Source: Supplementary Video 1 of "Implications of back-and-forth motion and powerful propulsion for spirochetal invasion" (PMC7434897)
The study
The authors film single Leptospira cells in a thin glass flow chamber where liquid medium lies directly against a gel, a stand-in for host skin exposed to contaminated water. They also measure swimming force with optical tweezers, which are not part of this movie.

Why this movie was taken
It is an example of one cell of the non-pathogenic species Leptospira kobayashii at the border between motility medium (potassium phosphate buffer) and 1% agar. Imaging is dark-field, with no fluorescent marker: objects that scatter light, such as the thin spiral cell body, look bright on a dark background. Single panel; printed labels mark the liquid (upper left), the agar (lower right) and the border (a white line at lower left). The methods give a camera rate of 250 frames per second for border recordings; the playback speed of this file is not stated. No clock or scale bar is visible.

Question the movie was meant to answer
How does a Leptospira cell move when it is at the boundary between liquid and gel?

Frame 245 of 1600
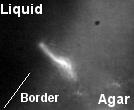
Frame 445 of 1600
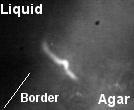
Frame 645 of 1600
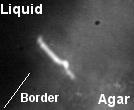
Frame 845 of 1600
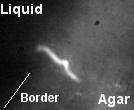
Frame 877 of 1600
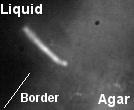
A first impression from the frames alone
The sharp kink passes through the middle of the cell body, where a polar flagellum probably does not reach. Frames: in frames 320-457 and 845 the kink divides the visible body at roughly 40-45% of its length from the front. In frames 593, 639 and 821 it lies much nearer the front, at the same place in the field. Established: Leptospira periplasmic flagella are short, sit near each pole and do not overlap, so the middle of the cylinder is thought to be comparatively stiff. Inference: a sharp bend that moves through mid-body should come from outside force. This argues against the 'repeating front spiral' alternative more directly than the bend's fixed position does. It could also let the lateral force on a single cell be estimated from its bending.

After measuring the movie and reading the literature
One Leptospira bends mid-body at one agar spot
In one filmed cell of a spiral bacterium at the edge of agar, a sharp bend stayed at one spot in the field while up to almost half of the body slid back and forth through it, which suggests that the gel, and not the cell, made the bend.

Leptospira is a thin spiral cell with a short flagellum inside each end. Its ends change shape actively; its middle is described as relatively rigid. The first reader saw a sharp bend that seems to pass through the middle at the liquid-agar border and inferred an outside force.

Limits first. This is one cell; 0 of 2 other border movies repeat it cleanly. The gel structure is not visible, the flagellar length of this species was not found, and no flagella-less cell, 3D view or scale is available. So the cause is inferred, and flagellar reach and force are untested.

The observation holds. All 184 kept frames from 319 to 868 were traced. The part beyond the kink ranges over 9-48% of the body; bend position and angle were measurable in 169 frames, covering about 15-48%. In an unrestricted search the sharpest bend stays within MAD 0.2 x 0.4 px while the tip varies by 3.3 x 2.0 px. Body length is constant whatever the insertion (r = 0.005), so changing tilt does not make the effect. Camera drift is 0.14 px. The bend is about 38 deg.

Controls mostly agree. The withdrawn cell's middle turns by 4.4 deg (max 7.4, 17 frames), and a free cell of the species in Video 6 by at most 17.1 deg (197 frames), although its ends reach about 31 deg. The same cell has a second fixed bend later.

Some measurements weaken the simple picture. The kink shifts by up to 0.1 px per px of insertion, the angle falls slightly with insertion (r = -0.39), the path beyond the kink varies by up to 2.3 px in frames 501-700, and frames 1213-1275 contain mid-body turns up to 29.5 deg. A fixed short bend is shown; a rigid tunnel is not. Video 2 has a similar bend but its tip is still, and Video 3 shows none.

An outside cause is very likely (about 90%), a crooked agar gap the best form of it (about 75%). A particle or adhesion as pivot remains (about 15%). An active front spiral is unlikely because the bend reaches 48% of the body and stays in the field.

The source paper reports the back-and-forth entry and suggests route search, but tracks ends and centroid only. The nearest review opened says the body is elastic and its middle relatively rigid. What is left as new is this measurement in one cell. Because an elastic filament is expected to bend in a crooked pore, I rate it a new case of a known kind.

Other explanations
1. Adhesion, debris or a stuck particle acting as a pivot (about 15%). For: one bright spot at the kink; the path beyond it varies. Against: the body slides freely, and an S shape (-15, +36, -21 deg) is held with a steady contour behind it. It would still be an outside force.
2. The cell's own front spiral or an active bend (about 4%). For: before frame 250 a blurred coil sits at the same place; the cell makes bends of about 31 deg at its ends when free; L. interrogans shows mid-body turns to about 20 deg in liquid. Against: the bend reaches 48% of the body and stays in the field; free L. kobayashii mid-body max is 17.1 deg, one cell.
3. Foreshortening by tilt (about 4%). Against: projected length does not change with insertion (r = 0.005). For: 2D only, so a constant tilt that alters absolute angles and fractions is not excluded.
4. Permanent kink or division site (below 1%). Against: the bend slides along the body and is gone after withdrawal.
5. Tracing or drift (about 1%). Against: drift 0.14 px, visible by eye, unrestricted search agrees. For: saturation and smoothing limit the angle.

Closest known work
Nearest opened: PMC7434897 (source; opened). Same: this cell shuttling at the border, route search. Left as new: measurement that a bend stays fixed in the field while up to 48% of the body slides through it (1 cell).
PMC7225975 (opened, passages). Same: Leptospira cylinder 'relatively rigid', flagella too short to overlap, cell body elastic but 'not too flexible to be buckled by mechanical stress' when free in liquid. Differs: passages read contain no bending of the middle by gel.
PMC8837006 (opened, passages): flagella too short for contact; no gel bending in passages read.
PMC7065911 (opened, passages): flagellar curvature and sheath; no body bending in gel in passages read.
Abstracts only, not opened: PMC5064287 (Spirochaeta thermophila bends up to 180 deg), PMC12205082 (Pseudomonas putida trapped in agar), PMC12820085 (flagellar wrapping in narrow passages).
Older work on Leptospira in agar and Borrelia in gelatin was not found by the search, so prior description there is not excluded.

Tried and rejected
- First two tracings ran into halo or label areas and were discarded; local background subtraction fixed it.
- Kink SD from the search limited to 5 px is not used alone; the unrestricted search is the main evidence.
- Earlier wording '9-48%' for the bend was too wide: bend data cover insertion above 8 px, about 15-48% (169 of 184 frames).
- Force from bending: no scale, stiffness or unsaturated corner.
- Deep stop at about 25 px as a flagellar-length limit: untestable here.
- Real time: not derived. Playback and frame repeats are uncertain; at 250 fps the cycles would be faster than the paper's reversal rates (up to about 6 per second, Fig. 2D), so the file is probably subsampled in time (inference).
- Video 3 angles: not used for a positive or negative claim because of saturation.

